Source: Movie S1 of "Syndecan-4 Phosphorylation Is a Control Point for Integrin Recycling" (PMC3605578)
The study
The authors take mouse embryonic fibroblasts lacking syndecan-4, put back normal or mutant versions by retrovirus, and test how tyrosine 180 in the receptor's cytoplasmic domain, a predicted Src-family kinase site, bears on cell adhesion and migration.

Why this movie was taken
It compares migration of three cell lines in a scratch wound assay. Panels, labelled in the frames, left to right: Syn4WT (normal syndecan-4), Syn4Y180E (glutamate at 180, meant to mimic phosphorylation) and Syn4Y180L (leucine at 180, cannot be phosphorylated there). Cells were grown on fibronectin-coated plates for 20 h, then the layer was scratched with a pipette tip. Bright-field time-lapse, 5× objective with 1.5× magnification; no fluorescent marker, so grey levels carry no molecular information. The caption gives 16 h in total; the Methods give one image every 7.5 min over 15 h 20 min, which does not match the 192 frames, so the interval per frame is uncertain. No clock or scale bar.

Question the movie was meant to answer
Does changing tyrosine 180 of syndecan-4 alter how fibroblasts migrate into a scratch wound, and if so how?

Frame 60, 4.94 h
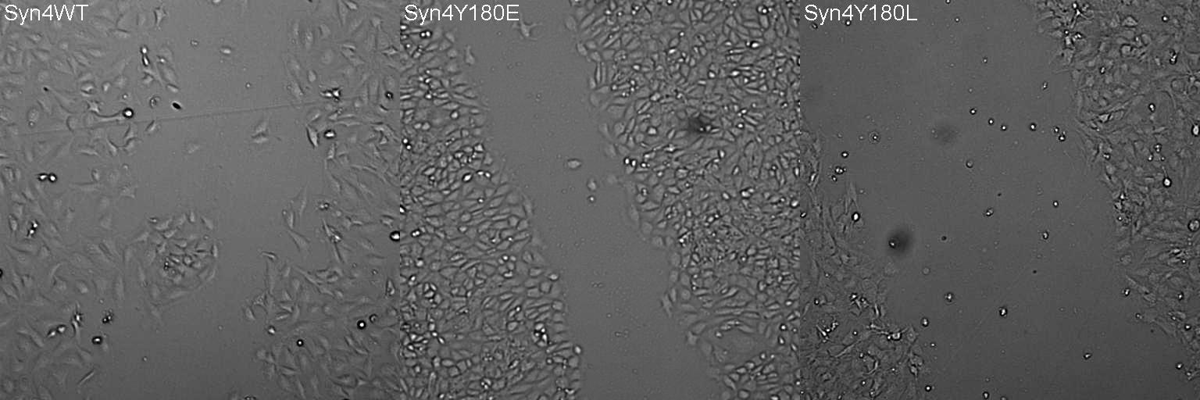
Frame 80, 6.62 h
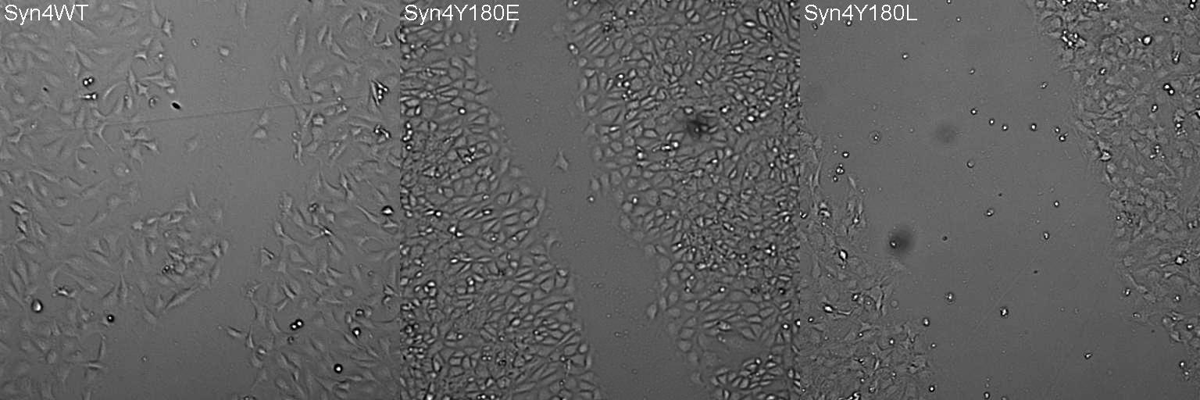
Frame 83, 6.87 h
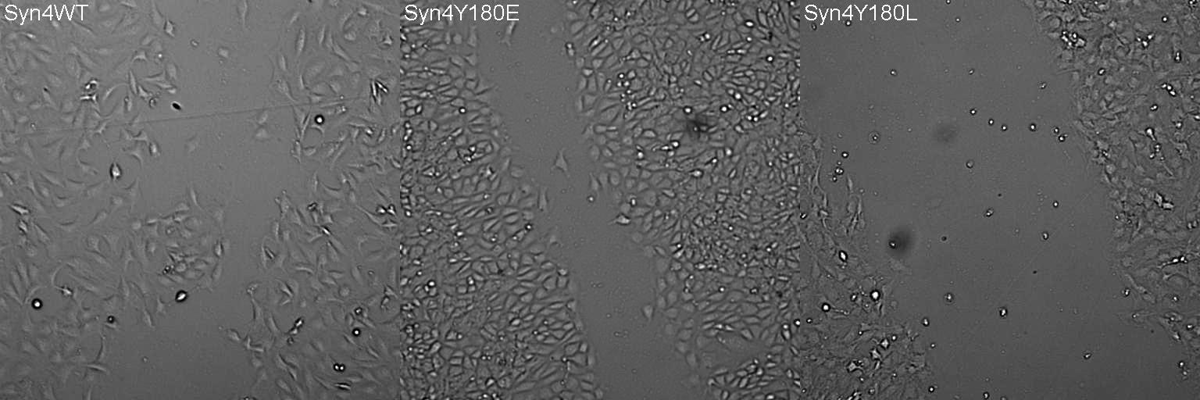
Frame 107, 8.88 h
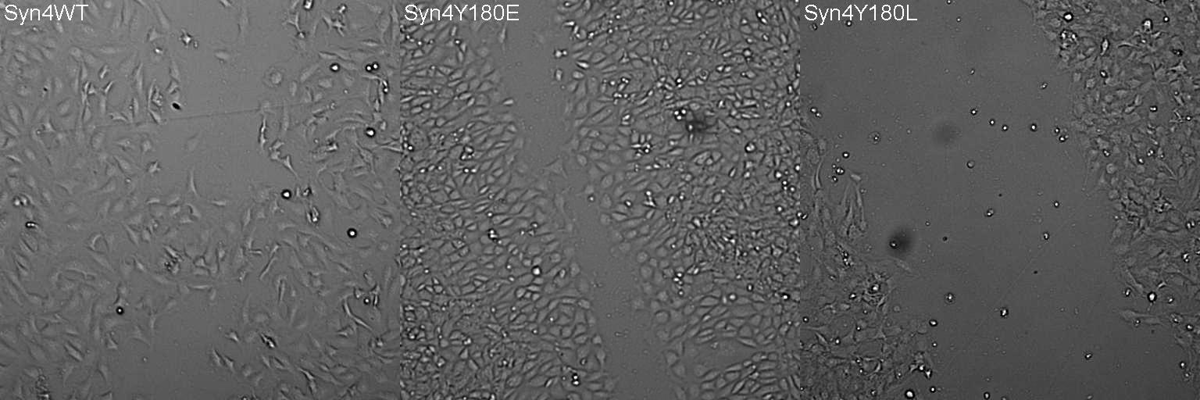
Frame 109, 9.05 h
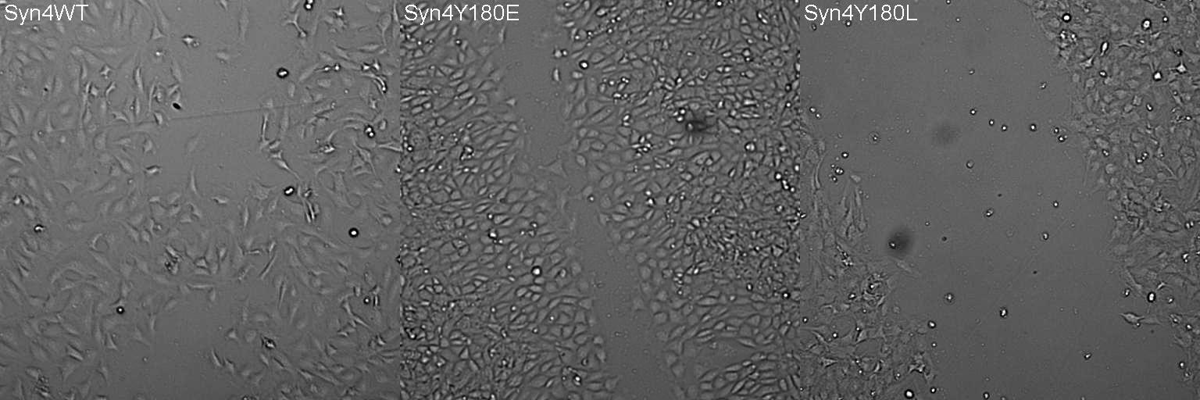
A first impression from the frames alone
Y180L sheet gains cells by division but its margin does not advance, so crowding alone does not drive closure. Frames: Y180L cells repeatedly round, split and re-flatten, and the right sheet looks more packed and refractile late than around 3 h, yet that edge hardly moves. Inference: added cells accumulate behind the margin. This weakens the idea that crowding by itself explains Y180E closure and points to a lack of effective edge traction or persistent fronts in Y180L. Apparent packing in bright field also depends on rounding and focus.

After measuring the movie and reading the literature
Dividing mutant fibroblasts barely advance into the wound
In one filmed wound, fibroblasts whose syndecan-4 cannot be phosphorylated at tyrosine 180 kept dividing throughout, yet the layer moved forward by only about one cell width because its cells hardly moved; whether the layer became more crowded could not be measured reliably.

One part of the claim cannot be tested with this file: whether the Y180L sheet becomes more crowded. My cell counter gave late/early ratios of 0.99-1.28, but when I compressed the same image to mimic a 30% rise it reported only 0-10%. A shuffled count by eye rose 24%, at 4 of 4 sites, which is suggestive only. Cell losses were not counted.

The divisions are real. Of 119 brief rounding events in Y180L, all inspected as filmstrips, 95 show a flat cell rounding and splitting into two; 24 are doubtful, a few perhaps dying cells. The events run through the whole movie and, on the right, are as common near the starting edge (35) as deeper in (36). The panel is steady and has no repeated frames.

The margin is slow, not fixed. By frame 81 it had moved 3.5 px on the right and 9 px on the left, against 53 px for both Y180E margins. By the end it had gained about 10 and 18 px, roughly a cell width, and the sheets had grown 16-24% in area. Cells behind the margin hardly move either: mean displacement toward the gap was near zero in Y180L, while Y180E and WT sheets flowed in. This looks like a sheet of immobile cells, not a moving crowd held at a blocked edge. One measurement leans the other way: late flow in the left sheet was slightly toward the gap.

So division did not close this one wound. It does not follow that crowding is unimportant in Y180E: a line that cannot move does not test that, starting densities were unmatched, and this is one field per line. The paper holds stronger evidence on the defect itself, since sparsely plated Y180L cells also scarcely migrate (Fig 2E-G). 'Persistent fronts' is not the right phrase: Y180L persistence equals WT in Fig 2C and S4F, and speed is what falls. In NIH-3T3-derived cells the fall is only about half (Fig S4E), so near-arrest is not general. Edge traction is not measured in the parts I read.

The migration block is the paper's result. Continuing division is visible in its movie but apparently unmentioned, and is unsurprising in large-T-immortalised cells. Separating proliferation from migration is routine in fibroblast scratch assays, and growth pressure can drive closure elsewhere. Nuclear counts by distance, matched densities and a proliferation block in Y180E would decide it.

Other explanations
1. Crowding pushes a little: margins creep 10-18 px, area x1.16-1.24, left late flow 0.30 px per 6 frames. Against: right flow is nil or slightly backward (late -0.15), and edge-cell spreading would look the same. About 0.2 as a partial contributor; compatible with the best explanation.
2. Packing only apparent, from rounding, debris and focus: bright objects rise 56 to 75 per frame, coarse count near the margin flat (0.99). Against: many divisions versus small area gain, by-eye count +24% at 4 of 4 sites. About 0.3; untested by any reliable count.
3. Edge-specific failure with pile-up behind a blocked front (the reader's reading). Against: interior equally still, no margin-specific rise found, sparse cells also slow. About 0.1.
4. Loss of persistence as cause. Against: Y180L persistence matches WT in Fig 2C, 2F and S4F; speed falls. About 0.05.
5. Damage or poor health of this well (debris on the margin, some blebbing events among the 24 doubtful). Against: sustained division, and the paper's n > 100 tracked cells. About 0.05.

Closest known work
Nearest: PMC3605578 (source, opened): same cells and movie; reports the migration block in scratch and sparse assays. What is left as new is only the count of continuing divisions and the near-zero interior motion in this field.
PMC2923192 (opened, passages): fibroblast scratch assays with mitomycin C to separate migration from proliferation; same logic, other stimulus.
PMC13404738 (opened, passages, preprint): epicardial gap closure driven by growth-mediated compression; cites small MDCK gaps closing within 10 h without proliferation. Shows the answer depends on system and time; not fibroblasts.
PMC3194834 (opened, passages): connexin43-null MEFs close scratches slowly from a polarity defect, but remain motile.
PMC3202633, PMC3898272 (not opened; seen in search): syndecan-4 and integrin endocytosis in fibroblast wound healing.
PMC2042149: attempted, not in the open collection; not used.

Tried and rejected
Texture masks for sheet area: contaminated by gap debris, replaced by per-row margins. Blob counting as density: rises in the WT gap as it should, but strongly compressed at sheet density, so set aside. Division counting in Y180E: detector swamped by refractile cells. My first estimate of 'about 100' divisions was replaced by inspecting all 119 events (95 clear, 24 doubtful). By-eye tile count kept as suggestive only. Hours and microns not used because interval and scale are uncertain.

